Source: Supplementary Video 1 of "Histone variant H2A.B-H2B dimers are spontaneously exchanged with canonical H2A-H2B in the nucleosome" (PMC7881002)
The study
The authors reconstitute nucleosome core particles (NCPs) in vitro from recombinant human histones and a 146 bp palindromic α-satellite DNA. They compare NCPs containing the histone variant H2A.B, which has a short C-terminal tail, with canonical H2A NCPs and a chimeric H2A mutant, and ask how histone dimers behave in them. No cells are filmed.

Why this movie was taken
It shows H2A.B NCPs (frame label "H2A.B nucleosome") by high-speed atomic force microscopy in tapping mode, in buffer at about 25 °C, on poly-L-lysine-coated mica. There is no fluorescent marker; the orange scale is AFM topography, with brighter meaning higher. NCPs about 6 nm high were selected, and scratching by the AFM probe was used to disrupt them. The description says three representative NCPs are shown; they probably follow one another, with the printed clock restarting for each, but this is not stated. Imaging rate 2.5 frames per second (0.4 s per image); many movie frames are repeats. Scale bar 20 nm.

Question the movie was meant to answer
How do the shape and height of single H2A.B NCPs change over time under the probe, and what happens to their parts?

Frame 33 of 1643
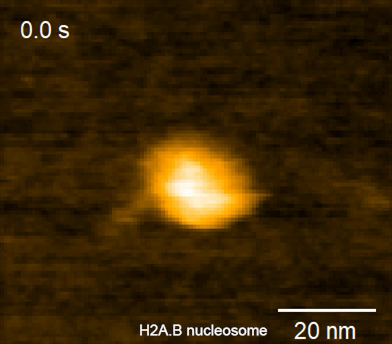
A single nucleosome core particle sits on the mica, still compact and apparently assembled. In a canonical particle, 146 bp of DNA makes about 1.7 left-handed turns around a histone octamer: a central (H3-H4)2 tetramer flanked by two H2A-H2B dimers, which hold the outer part of the wrap. Here H2A.B replaces H2A. Its short C-terminal tail and altered docking region weaken the dimer's grip on H3-H4, and in other work H2A.B nucleosomes wrap only about 120 bp, leaving the DNA ends loose. The probe's repeated tapping and scratching supplies a mechanical load that tests whether the dimers stay with the tetramer, leave, or move along with the DNA.

At 0.0 s the particle is one continuous tall mass with no separate lobes, as expected if histones and DNA are still together. It measures roughly 20 nm across, wider than the 11 nm disc partly because the tip broadens it. The highest part is off-centre and uneven, so the particle may be tilted or loosely packed on one side. A faint, low ridge leaves one flank for several nanometres and is probably an unwrapped DNA end, though one image cannot prove it. Individual histones are not resolved.

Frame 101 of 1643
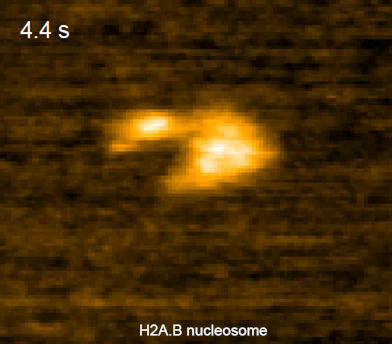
The particle is opening up: between about 2.8 and 4.4 s it loses roughly 40% of its height relative to the scan noise, and part of it moves outward without fully separating. The low ridge on its flank recurs at 0.4 and 1.2 s while changing direction, which strengthens the reading of a loose, mobile DNA end. The core stays compact until 1.6 s. By 2.0 s a broader arm spreads from one side, several projections follow at 2.8 s, and at 3.6 s a notch cuts into the mass. By 4.4 s a small, tall lobe lies about 15 nm from the main body, joined by a low bridge, and a second, shorter arm leaves the body.

The lobe stands higher than the bridge, so it is probably protein, plausibly an H2A.B-H2B dimer still bound to DNA that peeled off the tetramer. Weak docking to H3-H4 would let the dimer leave with its DNA. A folded or crossed DNA segment remains possible. Each image is rescaled to its own tallest point, which hides the height loss; a disc that began near 6 nm would now be about 3.5 nm high, as expected if it has spread over the mica.

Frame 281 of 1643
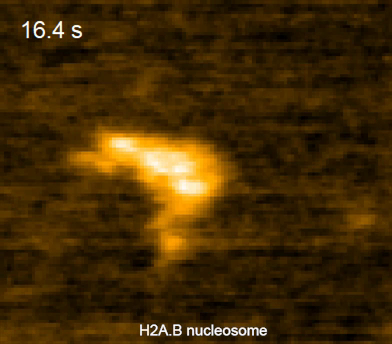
The opened particle is already a three-part chain, and it flexes with no steady progression toward dissociation. A larger body carries a lobe on each side at 6.0, 9.6 and 10.8 s, the lobes 13–18 nm from the body across lower bridges. Each lobe holds roughly a quarter of the particle's volume and the body about half, the shares expected for an (H3-H4)2 tetramer flanked by two H2A.B-H2B dimers, though tip broadening and DNA blur them. The chain stretches out at 8.4 s, folds into a ring-like shape at 10.4 s, gathers at 11.2 s, reopens by 12.4 s and partly gathers again by 14.4 s. The lobes stay linked to the body, so probably DNA tethers them.

At 16.4 s several tall peaks line up along the body, while a thinner, lower tail with a small bump extends from one flank. The whole contour is roughly 40 nm, approaching the 50 nm of straight 146 bp DNA, so much of the wrap has probably been lost. Height stays near the level reached by 4.4 s, so folding back has not rebuilt the tall disc; thermal motion, mica contacts and probe pushing could all refold the chain. No tall piece has clearly detached.

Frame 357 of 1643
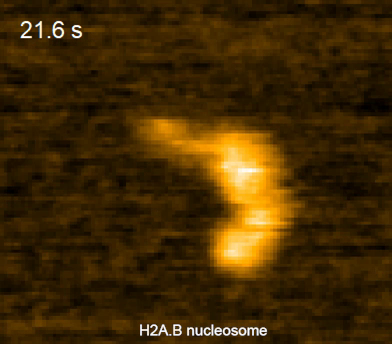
The three-part chain becomes especially clear, and then one lobe is drawn in to the body. At 17.2 s the central body, probably the tetramer, has a smaller tall lobe about 15 nm away on each side, joined by low bridges that are probably DNA. The chain swings from this C shape into a nearly straight line by 18.8 s, and three lobes persist at 19.6 s, making a chance fold less likely. This is the arrangement expected if both H2A.B-H2B dimers have left the tetramer face but still ride on the DNA.

One flank then changes. Its lobe, still about 15 nm from the body at 20.0 s, lies only about 9 nm away and lower by 20.4 s, and a thin, low, DNA-like tail is left outside it; by 21.6 s only that tail and a faint bump remain. The particle's total volume hardly falls, although the lobe had held about a quarter of it, so inward sliding of a dimer toward the tetramer fits better than release. Folding of the lobed stretch could look similar, and no free piece is seen. The opposite lobe stays attached.

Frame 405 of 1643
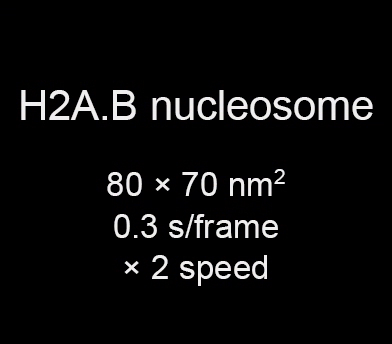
The first particle ends its recording still partly dismantled, with one arm of DNA stripped of its tall lobe and the other still carrying one. From 22.0 to 24.0 s the bare arm stays thin, less than half as high as the body, while it swings about its root, as expected for free DNA on mica. No dimer-sized lobe returns to it, so the change seen by 21.6 s was not a brief fluctuation. The main body is elongated and often shows two adjacent peaks, and the particle keeps about the volume it had with three lobes; both fit a dimer brought back beside the tetramer rather than lost. Flecks beyond the tail at 23.6 s are too fleeting to identify as a released piece.

The opposite lobe, probably the second dimer, folds back toward the body at 23.2 s and lines up below it by 24.0 s, streaked because it moves during the scan. It never separates.

A title card now introduces another H2A.B recording, at 0.3 s per image, so the first particle's later fate is unknown.

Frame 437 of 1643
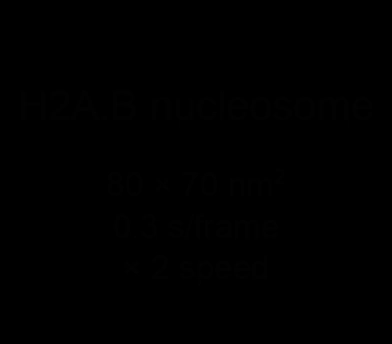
No nucleosome is in view during this interval, only the fading title card, so it adds nothing about the first particle: its missing lobe probably went back beside the tetramer, but this was inferred from shape and volume and cannot be checked further.

The card does set what the next H2A.B recording can show. Fully unwrapped, 146 bp of DNA is about 50 nm long, so an opened particle and its tethered dimers should fit within the 80 × 70 nm scan unless the particle drifts. At 0.3 s per image, slightly faster than the 0.4 s spacing of the first recording, a dimer moving along DNA may be caught in more intermediate positions, though a jump within one scan would still be missed. If lobes again leave the centre while staying linked by low DNA, the case for weak H2A.B-H2B docking to H3-H4 grows stronger, because one particle could simply have been damaged by the probe.

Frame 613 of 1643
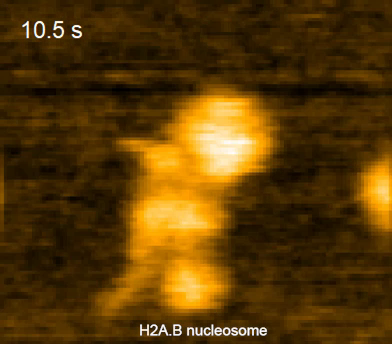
Two H2A.B nucleosomes lie in contact: a tall, assembled core and a neighbour that has already opened. The neighbour's body stands only about half as high as the core and carries two low legs from the first image; at 1.8 and 2.1 s a dip nearly separates it from the core, so the legs are probably its own unwrapped DNA. A lobe sits near the end of one leg at 0.9 s and through much of the interval to 8.7 s, probably an H2A.B-H2B dimer still on DNA. The core itself shows only a low stub on its far side from about 1.5 s, probably a loose DNA end.

The core then opens abruptly. It keeps about twice its neighbour's height until 10.2 s; one image later, at 10.5 s, it has lost roughly 40% of that height while its outline stays about 20 nm wide and the neighbour's height is unchanged. That fits a stacked disc loosening and settling on the mica.

In the same 0.3 s the neighbour's lobe appears on its other leg, about 14 nm from its body, leaving the first leg thin and low. A dimer hopping between DNA arms would explain this, although the legs could have swung or crossed between images.

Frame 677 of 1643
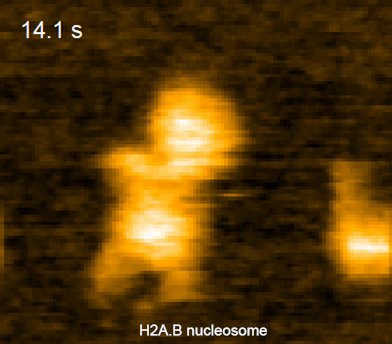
A histone-sized lobe, probably an H2A.B-H2B dimer, is moving along and between the two DNA arms of the lower particle. At 10.5 and 11.1 s it sits at one arm's tip, at 10.8 and again at 12.0 s it lies closer to the body on that arm, about 8–11 nm out, and at 12.3 s the arm is streaked, meaning it moves faster than the scan. The lobe is back at the tip, about 17 nm out, at 12.9 s. One image later, at 13.2 s, it is on the other arm, about 16 nm away, and by 13.8 s it caps that arm while the first is low. At 14.1 s both arms are low and the body rivals the upper particle in height, as if the dimer had rejoined it.

Sliding would explain the in-and-out movement and hopping between nearby arms the 0.3 s swap, though arm folding or crossing could mimic both. Since both arms root on the body, it is probably the (H3-H4)2 tetramer.

The upper particle keeps the reduced height it took at 10.5 s and now carries a lobe of its own, about 16 nm from its body at 10.8 and 12.0 s and closer in between. This is probably a dimer loosened as that core opened, though contact leaves its owner uncertain.

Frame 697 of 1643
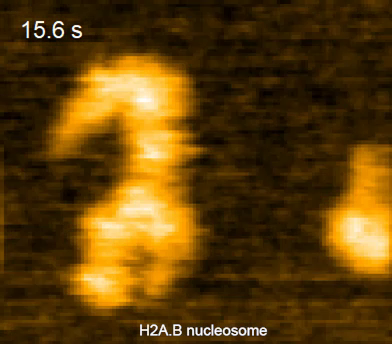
Both particles now show the opened form clearly, so the assembly reads as two partly dismantled H2A.B nucleosomes side by side. By 14.7 s the upper particle, already flattened, has spread around a low gap, and at 15.0 s a dip near background height separates it from the lower complex. This strengthens the two-particle reading over one nucleosome with a long tail.

At 15.0 s the upper particle has a tall lobe on one arm and a low second arm. By 15.3 s the lobed arm is low and a lobe sits on the other, about 8 nm away; by 15.6 s the bare arm extends about 20 nm, like free DNA. An H2A.B-H2B dimer may have slid or hopped between the arms, though the arms could have swung or crossed between images. The lobed arm now touches the lower complex, making exchange between particles conceivable but unproven.

In the lower complex, a lobe is back at one arm's tip from 14.4 s, so the gathering at 14.1 s was brief.

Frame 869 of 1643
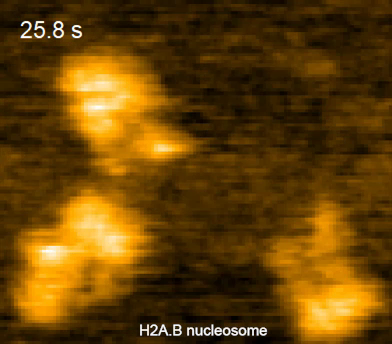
The two opened H2A.B particles keep rearranging their histones but stay distinct, each a body with tethered lobes. They crowd together at 20.7 s, are clearly apart at 22.5 s, and are separated by near-background height at 25.8 s. Whether a dimer was exchanged during contact cannot be told.

The upper particle now shows a body with two lobes, one on each arm at 16.5 and 17.7 s and side by side at 21.3 and 23.1 s, as expected if both H2A.B-H2B dimers still ride on the DNA. After 23.4 s one lobe remains out while the opposite arm is low, so the other dimer has probably drawn in to the body, although arm folding could hide it.

In the lower particle one arm carries two lobes in a row at 23.1 and 25.5 s. From 21.0 to 21.6 s an isolated piece lies just beyond that arm at the scan edge, and by 22.5 s a lobe caps the arm: a dimer could have let go and been recaptured, but a passing molecule is possible.

A third particle, drifting fully into view, has one mass only as tall as these opened bodies, and low, probably unwrapped DNA that changes from a broad cone to two projections. It is probably opened too.

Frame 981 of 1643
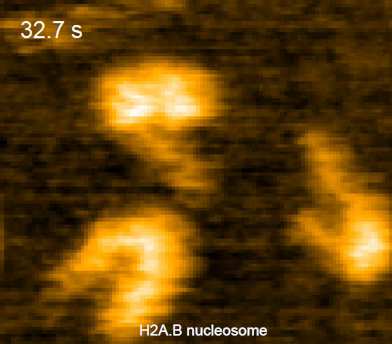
The upper H2A.B particle has drawn its outlying lobe back to the body and left a stretch of probably bare DNA behind. The lobe that lay about 16 nm out at 25.8 s has merged with the body by 27.0 s, when a low strand bridges this particle to the lower one; the strand comes free by 30.0 s. From 29.1 s two tall peaks sit side by side above this low, swinging tail, about 16 nm long by 32.7 s. A dimer sliding inward beside the tetramer would explain this, echoing the first particle, though folding of the lobed arm could look similar. A tall piece just beyond the body at 28.2 s, gone by 29.1 s, could be a passing molecule or a histone lobe.

The lower particle loosens into an arch roughly 35 nm long, with tall material along it, so histones probably still ride on mostly unwrapped DNA.

The third particle keeps one compact mass while its two low arms swing, reaching about 20 and 12 nm by 32.7 s. Its mass is no taller than the opened bodies beside it. With about 30 of 50 nm of DNA in the arms, only enough is left for a tetramer-sized core, so its dimers have probably left or lie against the tetramer.

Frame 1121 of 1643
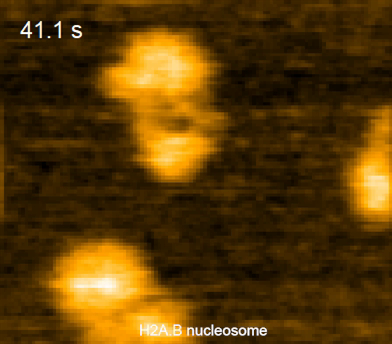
The upper H2A.B particle puts a histone-sized lobe back out, and that lobe swings around the body toward the arm that looked bare. At 33.3 to 33.9 s one of its two adjacent peaks moves out about 15 nm on the far side while the low tail persists, so the gathering at 32.7 s was temporary. The lobe's bearing then turns step by step through 34.2, 34.5, 34.8 and 35.1 s until it lies on the tail side at 35.4 s. An H2A.B-H2B dimer carried on a pivoting DNA arm explains this better than a hop, although handover to the tail as the two met is possible. The lobe then stays mostly 12–20 nm out, but gathers against the body at 38.7–39.3 and 40.5 s. At 41.1 s two low strands join lobe and body around a gap; if both are DNA, the dimer may be bridging two arms.

The lower particle's arch closes into a compact mass at 35.4 s, shows lobes again by 36.0 s, and ends as a tall body with a lobe about 12 nm away: reversible folding, not proven reassembly. It and the third particle are partly cut by the scan edge, so neither can be judged fully.

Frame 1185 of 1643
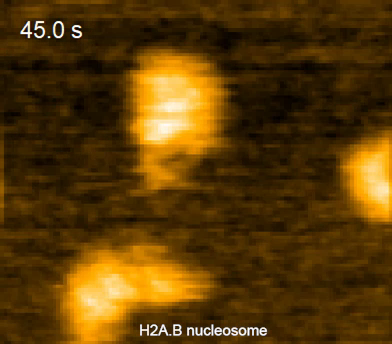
The upper H2A.B particle spreads into a body with two lobes and then gathers its histones again, within about four seconds. At 41.7 s its lobe still sits nearly 20 nm from the body across a low bridge, and by 42.3 s it lies closer. At 42.6 s two small tall lobes lie next to each other below the body, as expected if both H2A.B-H2B dimers are out on DNA. At 42.9 s two arms splay apart with a gap between their ends, supporting the earlier guess that the two strands at 41.1 s were separate DNA arms meeting at the lobe; the dimness then is a height rescaling set by a tall streak, not lost protein. At 43.5 s the arms close around a low gap, the lobes draw together at 44.1 s, and by 45.0 s two peaks sit about 5 nm apart in a compact mass, trailing roughly 10 nm of low, probably bare DNA. Inward sliding or arm folding could do this; correct reassembly is not shown.

The lower particle, partly cut by the scan edge, swings a lobe out about 16 nm at 44.1 s, then holds it nearer the body. No lobe visibly dissociates.

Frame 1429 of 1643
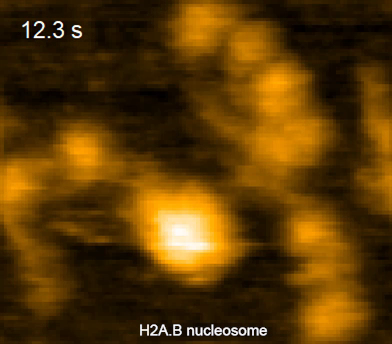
A third H2A.B recording begins, and its central nucleosome stays assembled for 12.3 s, about twice as tall as its neighbours, which behave like opened histone-DNA chains. The central core remains one mass about 20 nm wide. A low shoulder on one flank, perhaps a loose DNA end, changes shape and has largely drawn in by 9.9 s, but no lobe visibly leaves.

One neighbour begins as a rounded disc with a taller rim, opens by 2.7 s, and from about 5.7 s shows two lobes beside a low, DNA-like arm. Another reads as three linked lobes at 5.1 and 12.3 s, rearranged in between, which fits a tetramer flanked by two tethered H2A.B-H2B dimers. A third, on the core's shoulder side, spreads into an arc of lobes and low strands by 9.9 s. Crowding leaves the ownership of some strands uncertain.

Loose, lobe-sized pieces come and go among them. One stands alone at 6.6–7.8 s and reaches the arc-like neighbour at 8.1 s, where it may have bound. In the three-lobed chain, a lobe lies off to the side of its DNA at 7.5 s, and a similar piece rests near or against the core from 8.4 to 9.6 s, then vanishes. Release and capture of histones are therefore plausible, although scan disturbance near 8.1 s breaks the tracking.

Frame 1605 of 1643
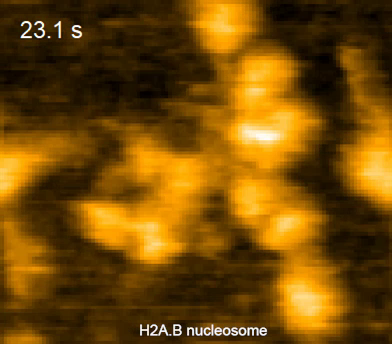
The central H2A.B nucleosome stays about twice as tall as its neighbours until 22.2 s, then loses a third of its height by 22.5 s and half by 22.8 s, leaving a chain of low lobes around a low gap at 23.1 s. From 14.1 to 19.5 s its compact core changes outline and leans from side to side without clearly losing a lobe; from 20.7 to 21.9 s the neighbouring three-lobed chain touches it. Its neighbours look taller at the end mainly because height contrast rescales once the peak is lost. The sudden opening fits dimers and DNA ends loosening together under the probe, though none of the lobes can be assigned.

The arc-like neighbour meanwhile appears to release a lobe. Its end lobe stretches away on a low strand at 12.9 and 13.2 s and stands apart by 13.8 s, as tall as the bound lobes; the piece lingers 20–25 nm away until about 20.1 s, while the neighbour keeps one lobe and a long, low, DNA-like strand. This may be a freed dimer, or an earlier visitor leaving again.

The three-lobed chain shows only an end lobe and a low arm at 15.9 s, yet inner lobes reappear by 16.8 s, perhaps through dimer sliding or hopping. During contact with the core some lobes may have changed owner.

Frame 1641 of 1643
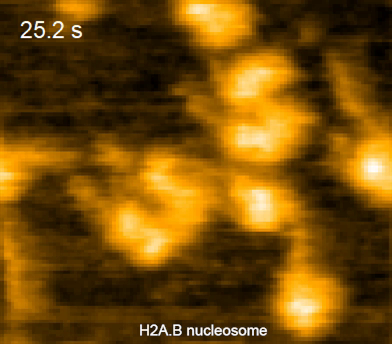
The central H2A.B nucleosome stays open to the end of the recording, flexing as a histone-bearing chain without regaining its tall core, so the collapse by 23.1 s was not a passing distortion. Its lobes curve around a low centre, nearly closing into a ring at 23.7 s. At 24.6 s an end lobe reaches about 15 nm outward, streaked by motion during the scan; by 24.9 s a lobe is back beside the others. That fits a dimer, or the tetramer, tethered by flexible DNA, although the probe may have pulled it. By 25.2 s two peaks sit close together and low arms, probably DNA, trail from one flank: gathering, not proven rewrapping.

In the neighbouring chain, the two inner lobes merge by 23.4 s, separate at 24.0 s and are one tall lobe from 24.6 s, joined to the end lobe by a low, DNA-like bridge. Reversible dimer sliding could explain this, as could DNA folding. Neither complex clearly releases a histone lobe.

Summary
In a nucleosome core particle, two H2A-H2B dimers hold the outer DNA turns against an (H3-H4)2 tetramer. H2A.B docks weakly to that tetramer, so probe load and thermal motion can probably convert the wrapped disc into a flexible chain of histones on DNA.

In recording one, a compact particle (0.0 s) lost about 40% of its height by 4.4 s and became a body with two tethered lobes, seen from 6.0 to 19.6 s. One lobe moved in to the body by 21.6 s, leaving a bare arm but almost unchanged volume.

In recording two, a tall core beside an already opened particle flattened within one image, between 10.2 and 10.5 s. Both then repeatedly spread and gathered, with one or two lobes each, to 45.0 s. A third particle was already low, with two bare arms.

In recording three, the central core held until 22.2 s, lost half its height by 22.8 s and stayed open to 25.2 s. A neighbour appeared to shed a lobe at 13.8 s. I saw no proven rewrapping.

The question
The movie largely answers this. Single H2A.B particles change from compact masses to a body with tethered lobes and can fold up again within seconds (recording one, 6.0–19.6 s; recording two, 41.7–45.0 s). Height falls by about 40–50% at opening in all three recordings, gradually over roughly 1.5 s in the first and within one or two images in the others, and is not regained; each image is rescaled, so this is relative height, not nanometres. In recording one each lobe holds about a quarter of the volume, as expected for H2A.B-H2B dimers around a tetramer. Lobes mostly stay tethered and shift position, consistent with sliding or hopping, with arm swinging and probe pushing possible; release is plausible in recording three. In the companion recordings canonical H2A cores lose a similar height in one image but leave thin DNA arms and isolated pieces nearby, while the chimeric particles look open and lobed like H2A.B. This supports a role for the short H2A.B tail, with only three recordings of each.

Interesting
1. A lobe changes DNA arms within 0.3 s, across about 16 nm (recording two, lower particle, 12.9–13.2 s), and another joins its body through two strands (41.1 s). A dimer may bridge two arms while transferring. Confidence is low to moderate, since another lobe visibly swung round its body (33.9–35.4 s). Labelling one dimer and both DNA ends for single-molecule FRET could separate transfer from swinging.

2. The third particle in recording two, half as tall as an assembled core, shows arms of about 20 and 12 nm at 32.7 s. That leaves roughly 50 bp in the body, close to the central 60 bp a tetramer organises [PMC9496766], so it may be a tetramer without docked dimers. Confidence is low to moderate. Labelled dimers would show whether any remain.

3. Lobe-sized pieces join and leave chains, and opened particles touch (recording three, 6.6–8.4, 13.8 and 20.7–21.9 s). Loosened dimers might pass between nucleosomes. Confidence is low, since tracking breaks at contact. Mixing particles carrying differently labelled dimers, at varied density and without a probe, would measure exchange.

